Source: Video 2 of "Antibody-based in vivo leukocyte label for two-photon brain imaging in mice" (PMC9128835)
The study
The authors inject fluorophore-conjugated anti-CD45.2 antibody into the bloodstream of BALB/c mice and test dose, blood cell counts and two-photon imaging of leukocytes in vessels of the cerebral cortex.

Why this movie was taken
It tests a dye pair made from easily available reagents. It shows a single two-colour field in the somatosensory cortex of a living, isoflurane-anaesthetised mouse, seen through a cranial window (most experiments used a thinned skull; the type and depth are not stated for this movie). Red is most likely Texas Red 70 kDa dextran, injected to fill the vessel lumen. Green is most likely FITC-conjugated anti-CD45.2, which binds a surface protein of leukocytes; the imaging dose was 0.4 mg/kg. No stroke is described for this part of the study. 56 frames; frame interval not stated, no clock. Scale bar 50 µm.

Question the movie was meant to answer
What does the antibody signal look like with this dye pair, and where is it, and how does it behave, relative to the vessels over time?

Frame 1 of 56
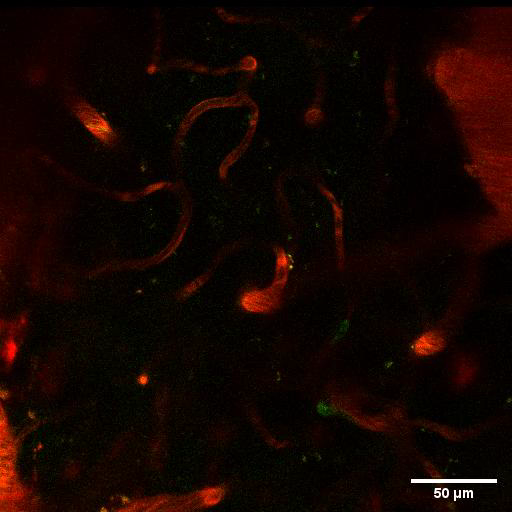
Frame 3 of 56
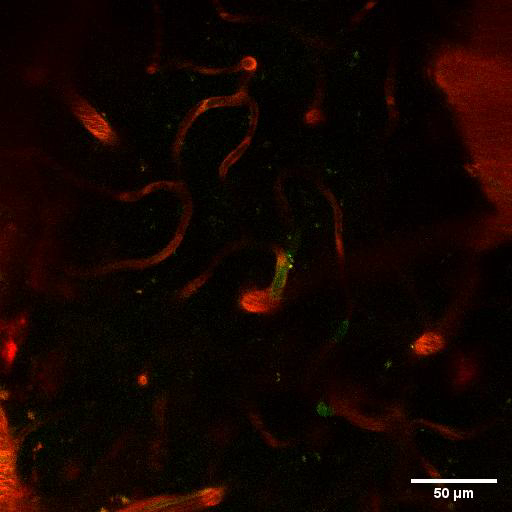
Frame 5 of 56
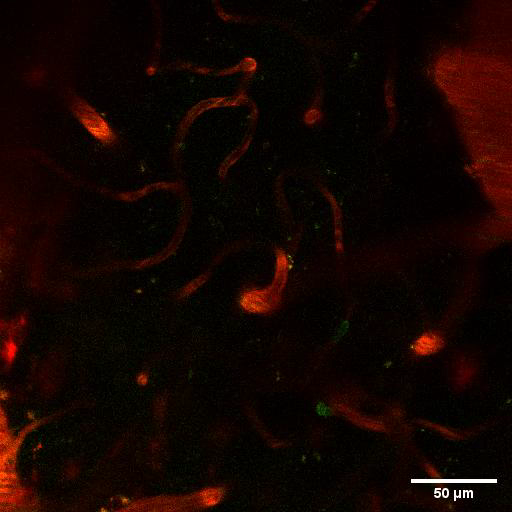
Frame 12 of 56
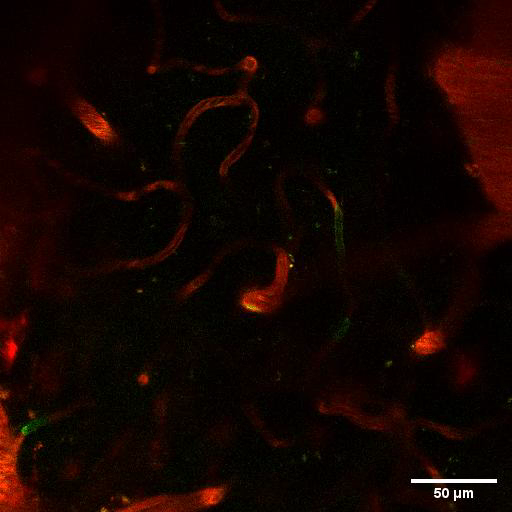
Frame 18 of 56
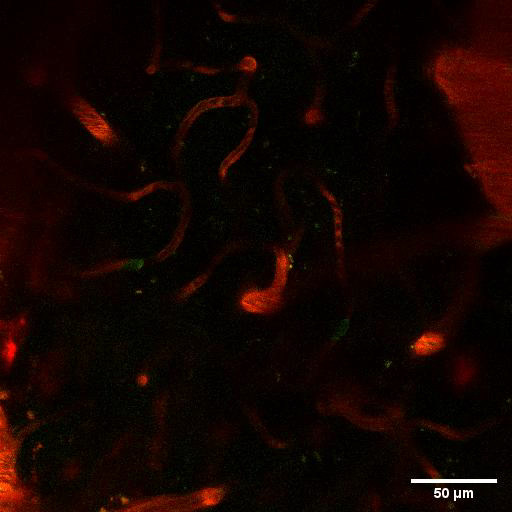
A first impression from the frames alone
One leukocyte is held for the whole movie while blood in its own capillary keeps renewing. Seen: an elongated antibody-positive body keeps its place in every frame shown. The dextran beads above it are rearranged from frame to frame, and other labelled bodies enter the same capillary (12, 41) without piling up on it. Established: a rigid plug filling an unbranched capillary should halt the column behind it. Inference: either the cell leaves a plasma and red-cell gap, or an unseen branch just before it carries the flow. A third option is that the cell sits in a side pocket or outside the lumen while blood bypasses it. This is not the simple stall usually pictured for capillary-arrested leukocytes.

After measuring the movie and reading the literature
Held white cell: flow past it not shown
One white blood cell sits still in a brain capillary for the whole film, but moving blood can be followed only to roughly 20 µm before it, so the film does not show blood slipping past the cell and an ordinary blocked segment would explain it.

What cannot be tested comes first: there is no z-stack, line scan or clock, so neither a branch, nor true stasis, nor how long the cell stays can be established. Everything concerns one cell in one movie.

The movie was made to show that FITC anti-CD45.2 and Texas Red dextran together reveal leukocytes in cortical vessels. Most labelled cells flash through capillaries. The first reader picked one that does not, and asked how blood keeps renewing in a capillary that a cell appears to plug.

The held cell is real. In 56 of 56 frames its centre wanders by about a pixel, with an outline of about 16 by 6 µm, without drift or repeated frames. Dextran-filled lumen lines up with both ends, so it is most likely inside the vessel. Flow in the bright limb above is real too: the red-cell pattern is new in every frame and three labelled bodies cross it (frames 12, 31, 41).

What fails is the link between the two. Change between frames is 0.3-0.5 of dye signal over most of the limb down to y 281 and 0.24 at y 288. It drops to 0.00-0.07 in the stretch touching the cell, and is 0.00-0.13 beyond it. That is less than in 4 of 5 dim control capillaries and less than a dimmed, blurred copy of the flowing limb predicts. No labelled passer of three is seen near or beyond the cell. The simplest reading is that flow leaves by an unseen branch where the vessel bends and blurs, and the cell sits in a stalled segment.

Several measurements go against that. The fifth control, a limb of the same arch, is as quiet as the target. No control is as dim. The lowest of the four livelier controls would predict only a small excess here. Red change inside the cell's outline is 0.15-0.20, possibly compression texture. Passers are also missed in the quiet arch limb. Blurred flow past the cell therefore remains possible, at about 0.28, and the stall reading is only about even.

The paper calls these cells circulating and reports adherent ones in its stroke experiment. Leukocytes lodged in cortical capillaries are already described, stalls occur before any injury, and can last minutes while nearby capillaries flow. Neither of the two other movies shows a comparable case.

Verdict: held cell confirmed; renewal in its own segment not confirmed; the paradox is unsupported and an ordinary stall is the best explanation.

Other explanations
1. Same unbranched vessel with blood passing the cell, hidden next to it by defocus and compression, about 0.28. For: continuity in projection, the quiet left arch limb, red change of 0.15-0.20 within the cell outline. Against: near-noise modulation on both sides, lower than 4 of 5 controls; no labelled body seen beyond the cell (0 of 3). A thin red line along the cell is not evidence of a gap, since moving bodies in frames 12 and 41 show similar red checker texture. 
2. Two capillaries at different depths that cross or end near each other in projection, about 0.15. For: the path blurs at y 285-305. Against: smooth alignment. 
3. Perivascular macrophage or other cell outside the lumen, about 0.05. For: never moves, dimmer than passers. Against: lumen dye lines up with both ends, body about lumen-wide, and the paper saw no extravascular labelled leukocytes. 
Remainder about 0.02. 
Excluded: stage drift and repeated frames. Unlikely: fixed autofluorescent debris, which is smaller (15-41 px against 171 px in the same persistence map) and often yellow.

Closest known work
Nearest opened: PMC11537984 (passages read). In Alzheimer-model mouse cortex, labelled neutrophils and monocytes sit in blocked capillaries; stalled neutrophils are larger than the lumen, stalled monocytes are not. Same: leukocyte arrested in a cortical capillary. Differs: disease model, cell types known, stacks. Left as new here: only the unproven idea of flow past an arrested cell; the passages read do not report it. 
PMC9128835 (source, opened): same label, cells adherent for 30 min. Differs: stroke experiment, mostly wider vessels. 
PMC10495839 (passages read): before stroke, 13% (4-8 months) and 27.5% (14 months) of capillaries stall at some time, most events under 8 s. Differs: no leukocyte label. 
PMC12340613 (passages read): stalls can last minutes; nearby capillaries can flow continuously. 
PMC8962364 and PMC8754422 (passages read): leukocyte plugging as a usual cause of stalls. 
PMC6508667: could not be opened, known by citation only.

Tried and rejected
Red line beside the cell as a plasma gap: rejected as evidence, since moving bodies carry similar red texture. 
A possible labelled passer beyond the cell at frame 28, noticed by eye: no green excess above 4 MAD there in any frame. 
Correlation of mean dye in the upper limb with that beyond the cell: 0.30, but a background patch gave 0.17 and the segment adjacent to the cell -0.12, so not taken as coupling; it slightly favours flow past the cell. 
Two trial control paths were unusable because of contaminated background: upper-left branch and large blurred vessel. 
Two searches for leukocytes held without blocking flow gave no direct match; titles and abstracts only.

